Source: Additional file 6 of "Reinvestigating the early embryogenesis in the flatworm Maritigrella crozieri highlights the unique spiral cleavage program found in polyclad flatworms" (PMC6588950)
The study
The authors use live imaging and 3D reconstruction to follow the early cleavages of this marine flatworm and compare them with the standard spiral cleavage pattern of other animals. In spiral cleavage, cells have fixed names; 4d is a fourth-quartet micromere of the D quadrant. In polyclads the fourth-quartet micromeres (4a-4d) are large and their sister macromeres (4A-4D) are small.

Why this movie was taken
To record how 4d divides. Embryos without egg shells were injected as oocytes with mRNA for EMTB-3xGFP (green, microtubules) and H2A-mCherry (red, nuclei and chromosomes). Several were filmed together in a dish with a Zeiss Axio Zoom.V16 stereo microscope, without optical sectioning. Labels give a vegetal view and point out 4d at the start; parts of neighbouring embryos are visible. The methods give one image every 5-7 min for this set-up; no clock is visible in the frames supplied, and some frames are repeats. Scale bar 100 µm.

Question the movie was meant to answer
How does 4d divide, in what orientation, and how do its daughter cells compare in size and position?

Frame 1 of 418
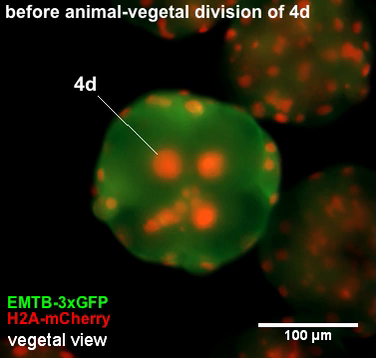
The embryo is a ball of unequal blastomeres about to run the next step of its spiral lineage, the division of 4d. Small micromeres from the earlier quartets cover it, their small H2A-mCherry nuclei lying around the rim. The large yolky fourth-quartet cells fill the vegetal side, and the small nuclei near the centre probably belong to the tiny macromeres 4A-4D. In many other spiralians 4d founds mesoderm and often some endoderm, and its first division commonly separates left from right, helping establish bilateral symmetry. The on-screen caption instead announces an animal-vegetal division. That axis runs along our line of sight, so the daughters could overlap, and their relative sizes may be hard to judge without optical sectioning.

At present 4d appears to be in interphase: its nucleus is large, rounded and evenly filled with histone, with no condensed plate, and EMTB-3xGFP is diffuse, with no spindle or asters. Two other large nuclei look similar, probably those of fourth-quartet sisters. Where a fourth might be expected, there is instead an oblique row of smaller, partly merged histone signals. This could be overlapping nuclei at different depths or an abnormally fragmented nucleus; one frame cannot tell. The neighbouring embryos carry many small nuclei, so they seem to have more cells in view.

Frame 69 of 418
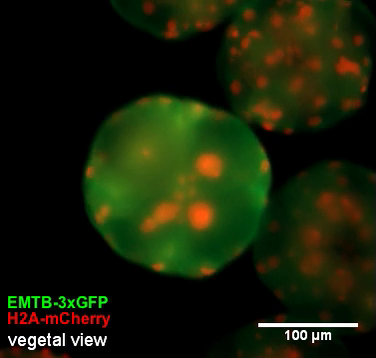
4d has entered mitosis, while the other large vegetal cells have not. Its big round nucleus is gone. In its place is a small, compact spot of H2A-mCherry inside a faint haze that fills the cell, as expected if the nuclear envelope has broken down. Excess unbound histone, which had filled the nucleus, has probably spilled into the cytoplasm, leaving only the condensed chromosomes visible. The chromatin also lies farther from the embryo's centre, nearer the middle of 4d, probably because microtubules centre it. EMTB-3xGFP forms only a faint glow around the spot, just beginning to stretch, so the division axis is still open. The spot stays single, with no anaphase yet; repeated frames prevent timing this.

The neighbouring large nuclei remain round and full, so 4d is dividing on its own schedule. The oblique row persists as a larger lobe joined to a smaller one, which makes a lobed or fragmented nucleus somewhat likelier than chance overlap. The surface micromeres bulge less, smoothing the embryo's outline.

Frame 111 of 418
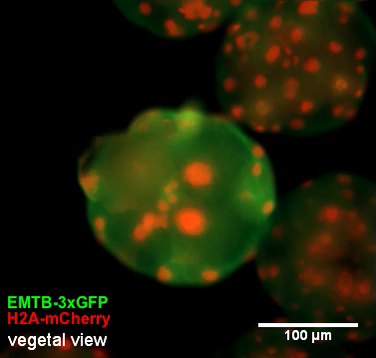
4d is still in mitosis: its spindle has turned and its surface has become contractile. EMTB-3xGFP first gathered into a band about 40 µm long, lying obliquely across the view with the chromatin spot on it, almost certainly the spindle. One end of the band then outshone the rest, and by the next image the band had become a bright, round glow centred on the chromosomes. The simplest reading is a spindle tipping until seen end-on, which fits the announced animal-vegetal division. The embryo also rolled slightly, but too little to hide so long a band. The chromatin then blurred and is barely visible; no second chromosome set or furrow can be seen, and the histone haze shows that large nuclei have not re-formed.

The cell has drawn its edge into a sharp boundary, and after the spindle turned its outer margin bulged around a thin-walled, nearly empty blister, which the movie's own label calls blebbing. Blebs elsewhere form when actomyosin contraction raises internal pressure and membrane lifts off a weak patch of cortex. Protrusions also accompany anaphase in this species' third-quartet divisions, so 4d may be dividing now.

The micromere nuclei look fuller and the cells at 4d's margin bulge again. Four small central nuclei are now distinct, strengthening their identification as 4A-4D. The oblique row now has three lobes, so fragmentation remains plausible.

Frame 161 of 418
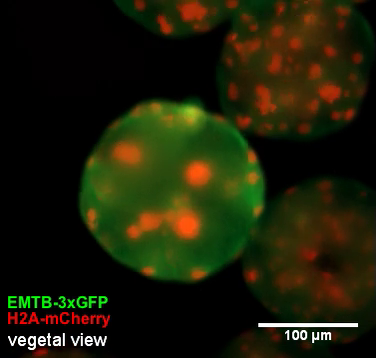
4d has completed mitosis, and its vegetal daughter, labelled 4d¹, has returned to interphase. A single large H2A-mCherry nucleus has re-formed in it, first dim and soft-edged, then brighter and fuller, while the histone haze in the cytoplasm faded. This fits a rebuilt nuclear envelope importing histone again as the chromatin decondenses. The blister has gone and the embryo's outline is smooth, so the blebbing was temporary and probably tied to division, with the cortex relaxing afterwards.

The movie's caption says 4d² was budded into the interior, on the animal side. No second nucleus or furrow is visible, as expected if 4d² lies beneath 4d¹. The absence of a side-by-side sister supports the end-on spindle, and 4d¹ still fills about the same area, but 4d²'s size cannot be measured here. The 4d¹ nucleus sits near the outer margin, not at the embryo's centre.

The other large nuclei remain undivided. The macromere nuclei have blurred, through either focus or sinking.

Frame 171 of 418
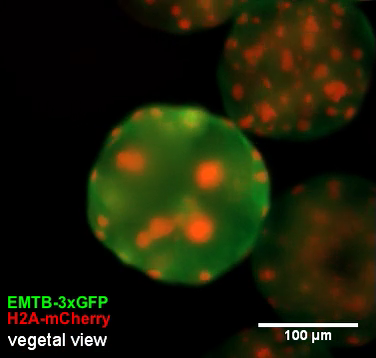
4d¹ stays in interphase, so the embryo is in a pause between divisions of its large vegetal cells. The nucleus nearest the outer margin, which I take to be 4d¹'s, remains filled with H2A-mCherry and shows no condensed spot. The other large nuclei and the three-lobed row are equally unchanged, and no spindle appears. The 4d¹ nucleus is oval, with a brighter and a dimmer part. This could be its own shape, or the 4d² nucleus lying partly beneath it, but without optical sectioning the two cannot be told apart.

The small surface cells are more active. At the margin opposite 4d¹ they bulged outward and then flattened, while their nuclei stayed visible, so this was probably a brief cortical contraction or rounding rather than a demonstrated division. A small protrusion over a cell bright with EMTB-3xGFP also sank back. Elsewhere on the rim, two touching nuclei became distinct, either recent daughters moving apart or a slight turn of the embryo.

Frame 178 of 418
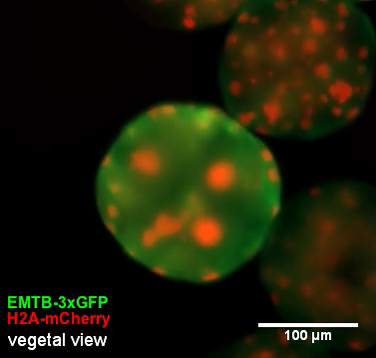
The large vegetal cells are still in interphase. 4d¹'s presumed nucleus stays large and filled with H2A-mCherry, with no condensed spot or spindle, and its undivided neighbours' nuclei are equally steady, as is the lobed row. The 4d¹ nucleus has changed only in form: its brighter and dimmer parts merged early into one tilted oval, now softer and dimmer than the other round nuclei and slightly farther from the margin. Nuclear rounding, sinking out of focus or a slight roll of the embryo could each explain this; the small surface nuclei along the nearby rim also shifted, so a roll probably contributes. Two overlapping daughter nuclei remain possible, but their two-part look did not persist, so it is weak evidence for where 4d² lies.

The surface micromeres now sit in a smoother outline. The cell bright with EMTB-3xGFP has become less of a compact glow, perhaps as its microtubules reorganise or as it turns away.

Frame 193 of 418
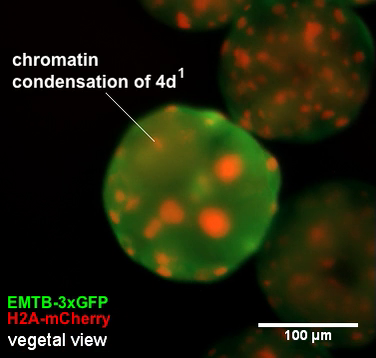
4d¹ has left interphase and entered its own mitosis, ahead of the other large vegetal cells. Its nucleus first swelled and brightened, then between two images lost most of its H2A-mCherry as a haze spread through the cell, leaving a small chromatin spot that tightened and is now labelled as condensing. This repeats 4d's own sequence: the nuclear envelope probably broke down, freeing unbound histone. The haze marks a broad territory, so 4d¹ remains a large cell, consistent with 4d² being small, though depth is still unseen. Around the spot EMTB-3xGFP has drawn out into a faint band lying in the plane of view, probably the spindle, so this division should separate daughters side by side. The chromatin is still single, with no anaphase.

As 4d¹'s nucleus collapsed, a smaller compact nucleus was left at its outer edge. It held its brightness for several images, then lost most of it in one step, together with a third small nucleus nearer the rim. Sharp loss long after 4d¹'s own suggests separate nuclei entering mitosis, rather than a dispersing remnant. The nearer one could be 4d²'s or a micromere's; the images cannot decide.

The neighbouring large nuclei stay round and full, and the lobed row is now two nearly separate bodies.

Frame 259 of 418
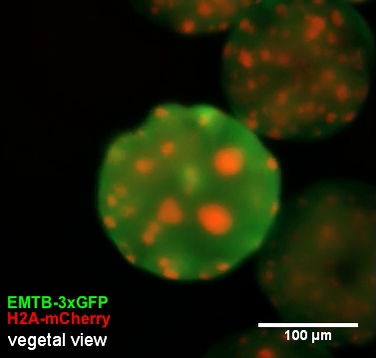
4d¹ has divided, this time side by side rather than along our line of sight. The EMTB-3xGFP band lengthened in the plane of view as the chromatin spot stretched along it and split. Two faint chromosome sets then moved from about 20 to 33 µm apart within two or three images, a rapid anaphase, and the line between them runs along the spindle band. The spots brightened into two round H2A-mCherry nuclei, now about 29 µm apart, while the haze faded, so each daughter is probably rebuilding its nuclear envelope and reimporting histone.

A notch deepened in the embryo's margin midway between the nuclei. It lies on a plane running from the rim toward the vegetal centre, matching the caption's "meridional division", and is probably where the cleavage furrow pulls the surface inward. The nuclei are similar in size and appear together, suggesting a roughly equal division, though the full cell borders are unresolved. In many spiralians 4d itself makes this left-right split; here it follows the budding of 4d², the order described for other polyclads (PMC3379954). 4d²'s nucleus still cannot be identified.

Beside the notch, a micromere's nucleus dispersed into a rounded haze, so it has probably entered mitosis. The other large nuclei remain in interphase.

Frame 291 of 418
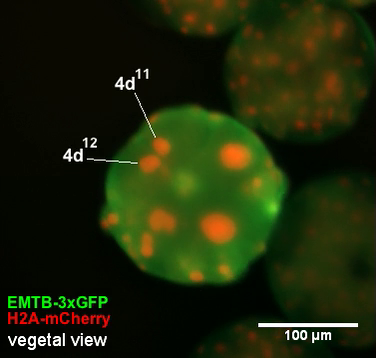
4d¹'s two daughters, now labelled 4d¹¹ and 4d¹², have settled into interphase side by side. Their H2A-mCherry nuclei quickly enlarged and drew together, from about 29 to 15 µm apart, until they touched, then eased back to about 20-22 µm. Each nucleus probably moved toward the new shared border as leftover spindle microtubules rearranged, as in many embryos after cytokinesis, and the partial retreat may be recentring in its own cell. The closeness is not refusion, since two outlines persist. The margin's notch outlasted the approach and flattened later, as expected if the furrow finished and the daughters pressed together, though no membrane between them is resolved. Their similar nuclei still favour a roughly equal split.

A faint histone patch now lies on the embryo-centre side of 4d¹². It could be 4d²'s deep nucleus, but is too blurred to assign.

The other large nuclei remain in interphase, the lobed row included. Small surface cells are more dynamic: EMTB-3xGFP brightened and faded in one at the rim, then brightened in another on the opposite side, suggesting asynchronous mitoses, though no spindle is resolved.

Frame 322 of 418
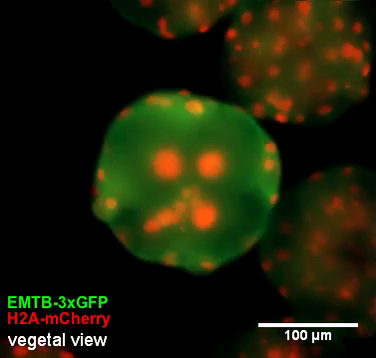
4d¹¹ and 4d¹² show no further progress here: they stay in interphase side by side while the picture holds still, so the stillness says nothing about how long this phase lasts. The embryo then appears in its starting state, with one large round 4d nucleus, sharp small central nuclei and the oblique row. This is almost certainly a replay of the recording, because two nuclei re-fusing while the whole embryo resets at once is not plausible.

The return allows a direct before-and-after comparison. The presumed 4d nucleus is roughly 27 µm wide, against about 17-18 µm for each 4d¹ daughter. The daughter nuclei had stopped enlarging well before the hold, so their small size is unlikely to be mere youth; nuclei often scale with the cytoplasm around them, and each daughter inherited only part of 4d's. The undivided large cells keep large nuclei, but these end farther from the embryo's centre, perhaps as cells rearrange or the embryo turns. The lobed row already existed before 4d divided, so that division did not cause it. 4d²'s nucleus remains unidentified.

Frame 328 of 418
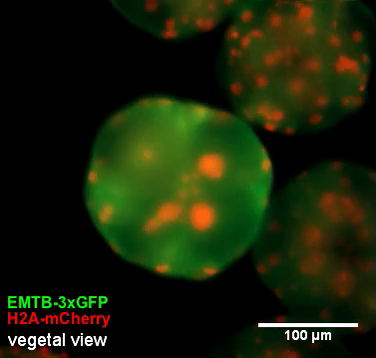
Replayed without the long pauses, the recording shows how abruptly 4d enters mitosis. Its nucleus first swells slightly and stays full of H2A-mCherry. It then dims while still round, and by the next frame only a small chromatin spot remains in a cell-wide haze. The intermediate state suggests the nuclear envelope becomes leaky before the nucleus collapses. If each frame is one image, the loss takes roughly 10-14 minutes. The haze stays within one broad quadrant, outlining 4d's large territory.

The nucleus also starts drifting away from its nearest large neighbour before it dims, with the biggest step at collapse (about 45 to 65 µm overall). This refines my earlier centring explanation: the movement precedes visible breakdown, so centrosomal microtubules may already be moving the nucleus, although a slight roll may contribute.

The presumed 4A-4D nuclei become distinct, while the other large nuclei and the lobed row stay in interphase. The micromeres flatten, smoothing the outline. 4d's spindle axis remains unresolved.

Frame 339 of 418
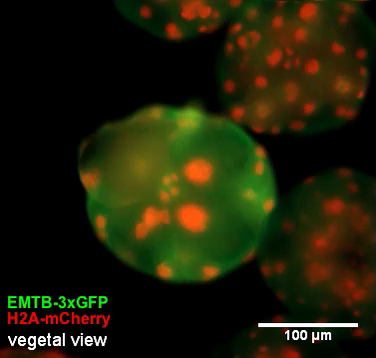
4d builds its spindle, turns it, and only then blebs. While its chromatin is still a compact spot, EMTB-3xGFP stretches into a band about 40 µm long and 14 µm wide lying obliquely across the view, persisting for roughly 25-35 minutes if each frame is one image. One end then brightens to one side of the chromatin, as if a pole were rising toward us. Within one further image the band becomes a bright round glow centred on the chromosomes. Tipping of the spindle to an end-on position explains this best; the embryo rolls slightly at the same moment, but by far too little. What turns the spindle is not shown, though astral pulling on the cortex is a common mechanism.

The cell's borders with its neighbours sharpen around this time, a sign of cortical tension probably generated by actomyosin. Only afterwards does a thin-walled blister lift from the outer margin, growing into a nearly empty bulge while the histone-tinged cytoplasm stays behind it. This order fits pressure building in the rounded cell and pushing membrane off a weak patch of free cortex, close to division. No anaphase, furrow or 4d² is resolved.

The four presumed 4A-4D nuclei become sharp as 4d rounds, perhaps because deformation lifts them into focus. The other large nuclei stay in interphase, and the lobed row shows its three lobes again. Late on, small surface cells bulge, and one opposite 4d gains a compact EMTB-3xGFP glow around chromatin, possibly a mitosis.

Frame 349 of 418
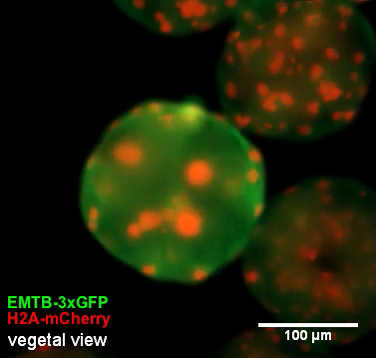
4d is leaving mitosis, and its visible daughter, 4d¹, is rebuilding a nucleus as the cortex relaxes. The blister shrinks first and collapses into a ragged edge just as a faint H2A-mCherry spot emerges within the fading EMTB-3xGFP glow. The spot becomes a small, elongated body, then a large oval nucleus, while the cell-wide haze clears. This fits chromatin decondensing inside a new envelope that imports histone, and rebuilding is more gradual than the abrupt loss at mitotic entry.

Chromatin reappearing at the glow, with no sister beside it, supports an end-on spindle whose vegetal chromosome set comes into view. 4d² remains unseen, so its size is still open. As it grows, the nucleus moves some 15 µm toward the outer margin, perhaps carried by its centrosome.

The presumed 4A-4D nuclei string out toward the lobed row and blur as 4d¹'s borders soften, suggesting that relaxation shifts them. The other large nuclei stay in interphase. Opposite 4d¹, the possibly mitotic small cell loses its distinct chromatin and compact glow, without visible daughters.

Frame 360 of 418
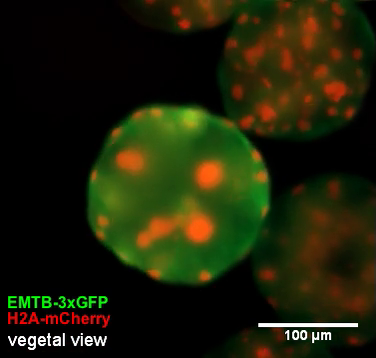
4d¹ stays in interphase, rebuilding complete, with no sign yet of its meridional division. Its nucleus remains large and filled with H2A-mCherry, with no condensed spot, spindle or cell-wide haze. If each frame is one image, this stretch alone lasts about an hour, against 10-14 minutes for the nuclear loss at 4d's mitotic entry, so the cell has ample time to replicate its DNA, though nothing here reports replication. The nucleus stretches toward the margin, then becomes a compact, tilted oval. Because this is replayed footage, its passing two-part look adds no new evidence for 4d².

The cortex of the small surface cells is livelier. On the far side from 4d¹, one bulges, partly flattens, bulges more strongly and flattens again while its nucleus stays intact, suggesting pulses of cortical contraction rather than mitosis. The protrusion over the EMTB-3xGFP-rich cell also retracts.

The presumed 4A-4D nuclei fade to haze and the lobed row's outlines blend, probably from sinking or a slight roll. The other large nuclei remain undivided.

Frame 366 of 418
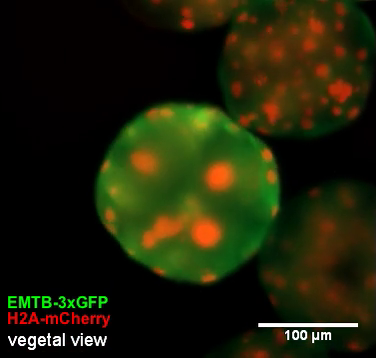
4d¹ is still in interphase. Its nucleus stays evenly filled with H2A-mCherry, with no condensed spot, cell-wide haze or spindle, which extends the pause by perhaps 30-40 minutes if each frame is one image. The nucleus gradually softens and dims while its large neighbours stay bright. This is unlikely to be the leakage that preceded 4d's collapse: that took about one frame and released a haze, and the first showing had 4d¹'s nucleus brighten again before it broke down. Slight sinking out of focus fits better.

The whole embryo drifts by about 9 µm, but the two nuclei on 4d¹'s side travel farther than the round nucleus and lobed row opposite. A slight turn of the embryo explains most of this, leaving little evidence that 4d¹ moves its nucleus actively. The lobed row and undivided cells are otherwise unchanged.

The surface cells settle into a smoother outline, and the EMTB-3xGFP-rich cell's glow spreads, through turning or microtubule reorganisation. 4d² remains unidentified.

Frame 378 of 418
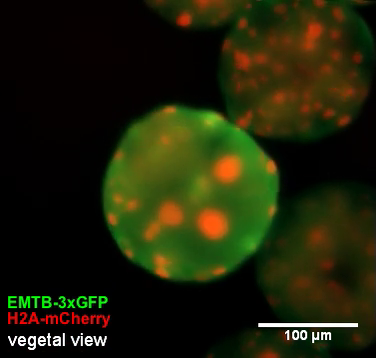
4d¹ ends its interphase and enters mitosis while the other large vegetal cells stay in theirs. Its nucleus first swells and fills with H2A-mCherry, confirming that the earlier dimming was not leakage, then collapses between neighbouring images into a cell-wide haze, probably through nuclear envelope breakdown. If each frame is one image, the loss takes at most 10-14 minutes, as fast as in 4d. A single chromatin spot remains, and late on the EMTB-3xGFP glow around it draws out into a faint band about twice as long as wide, lying in the plane of view. This is probably the spindle of a side-by-side division; there is no anaphase yet.

A smaller compact nucleus is left at the outer edge of the collapsed one. It holds its brightness for about 25-35 minutes, then loses most of it within one image, together with a third small nucleus nearer the rim, while other surface nuclei stay bright. Nuclear breakdown in two more cells fits better than fading or sinking, and 4d's collapse left no such companion, so a remnant of 4d¹'s nucleus is unlikely. The nearer one could be 4d², which in other polyclads also divides after 4d¹ and 4d² separate (PMC3379954), or a micromere; neither shows an identifiable spindle.

The lobed row narrows to a rounded body and a thin tail. More small nuclei appear along the flank, through division or a slight roll.

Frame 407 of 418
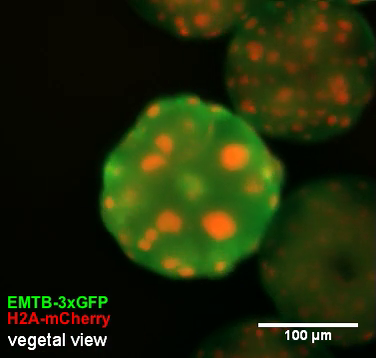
4d¹ completes its meridional division, and both daughters rebuild nuclei. The EMTB-3xGFP spindle lengthens into a long thin band in the plane of view, and the chromatin spot stretches along it and splits. The two sets move from about 8 to 32 µm apart in two images, so this anaphase takes roughly 10-14 minutes if each frame is one image. Round H2A-mCherry nuclei form some three images later as the haze clears. A notch in the margin lies in line with the gap between them, as expected of a furrow running from rim to vegetal centre, and later softens. The spindle's in-plane axis contrasts with the end-on glow in 4d, so successive divisions of this lineage are turned through a large angle. The nuclei fill and draw together to about 15 µm, touching, then settle near 21-22 µm apart. Their similar size again favours an equal split.

Once the haze clears, a small dim nucleus stays beside 4d¹². It could be 4d² or a deeper micromere.

A neighbouring micromere's nucleus dissolves into haze, probably entering mitosis, and another bulges from the opposite rim. The other large nuclei remain in interphase, and the row regains three lobes.

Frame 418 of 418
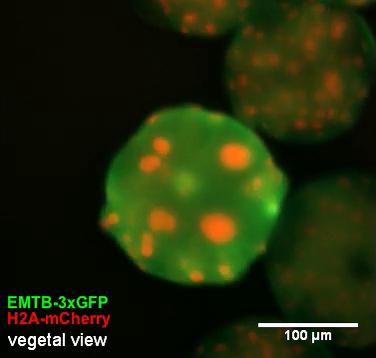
4d¹¹ and 4d¹² rest in interphase as the recording ends, while the surface micromeres keep dividing on their own schedules. The sisters' H2A-mCherry nuclei stay filled, similar in size and about 21-22 µm apart, so the meridional split looks complete and roughly equal. The undivided large cells also stay in interphase.

At the rim opposite the sisters, one micromere loses its distinct nucleus as EMTB-3xGFP tightens into a bright spot, probably a mitosis. Near the sisters, the hazy micromere noted earlier shows compact histone spots that then fade, so its daughters cannot be traced. Below it, a rim cell bulges and a second small histone body appears outside its nucleus, either a daughter or an extruded fragment. Shifting rim nuclei also suggest a slight roll.

A faint histone patch emerges on the embryo-centre side of the sisters, as in the first showing. It could be 4d², but its identity and size remain unproven. The lobed nucleus never divides, so its origin stays open.

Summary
In this spiral-cleaving embryo, large yolky vegetal cells and small surface micromeres divide on separate schedules. 4d starts in interphase (frame 1). By frame 69 its nucleus has collapsed into a chromatin spot and a cell-wide H2A-mCherry haze, probably through nuclear envelope breakdown. Its EMTB-3xGFP spindle first lies obliquely across the view, then becomes a round, end-on glow, and the cell blebs (by 111). By 161 its vegetal daughter 4d¹ has rebuilt one nucleus and the cortex has relaxed.

After an interphase, 4d¹ condenses its chromatin (193) and divides meridionally (259), leaving 4d¹¹ and 4d¹² side by side (291). Frames 322-418 replay the same embryo without the long pauses: 4d in mitosis by 328, 4d¹ rebuilding by 349, 4d¹ in mitosis by 378, two daughters by 407. At 5-7 minutes per image, its 97 images span roughly 8-11 hours, with each nuclear loss taking 10-14 minutes or less. The other large vegetal cells never divide.

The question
The movie answers partly. The captions say 4d divides along the animal-vegetal axis and buds 4d² inward. The images support the axis well, though indirectly: a 40 µm spindle band (between 69 and 111; 329-334) becomes a compact glow over the chromosomes within one image (335), best explained by tipping to end-on, and one nucleus returns without a sister beside it (161, 349). 4d¹ keeps a broad territory, which fits a small 4d². A small nucleus exposed when 4d¹'s nucleus collapsed is a candidate for 4d², but could be a micromere, so 4d²'s size and depth rest on the caption.

The second division is clear. 4d¹'s spindle lies in the plane of view, chromosomes part along it to about 33 µm (381-385), and two similar nuclei end about 20-22 µm apart (291, 418). Equal cell size is likely, though their shared border is unresolved. An animal-vegetal division before the bilateral ones is the order described for other polyclads (PMC3379954).

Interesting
1. 4d's lineage cycles while the other large vegetal cells stay in interphase. This fits earlier work on this species, where 4a-4c did not appear to divide (PMC2876153). Two of their nuclei nevertheless widen by roughly 15% during the recording, perhaps through growth or DNA copying without division. The asynchrony is certain; nuclear growth is only moderately so, since focus and saturated signal matter. EdU labelling and DNA quantification would test it.

2. The spindle turns before 4d blebs. The spindle may form in the plane and be pulled onto the animal-vegetal axis, while 4d¹'s later spindle stays in the plane. The shape change is clear; rotation is likely, but optical sectioning of both poles is needed. Cutting astral microtubules with a laser would test what turns it.

3. A large blister accompanied 4d's division, and none comparable was seen in 4d¹'s. It need not help bud 4d²: in this species protrusions also accompany anaphase in third-quartet divisions (Additional file 8), and early blebbing is common in polyclads (PMC3379954). It may simply release pressure from cortical contraction, or be worsened by shell removal. Myosin imaging, mild myosin inhibition and embryos left in their shells would help.

4. One presumed fourth-quartet nucleus is lobed from the start, before 4d divides, and never divides. It may reflect an earlier chromosome segregation error or overlapping nuclei; I favour fragmentation with low to moderate confidence. Light-sheet imaging with a nuclear envelope marker, across many embryos, would decide.

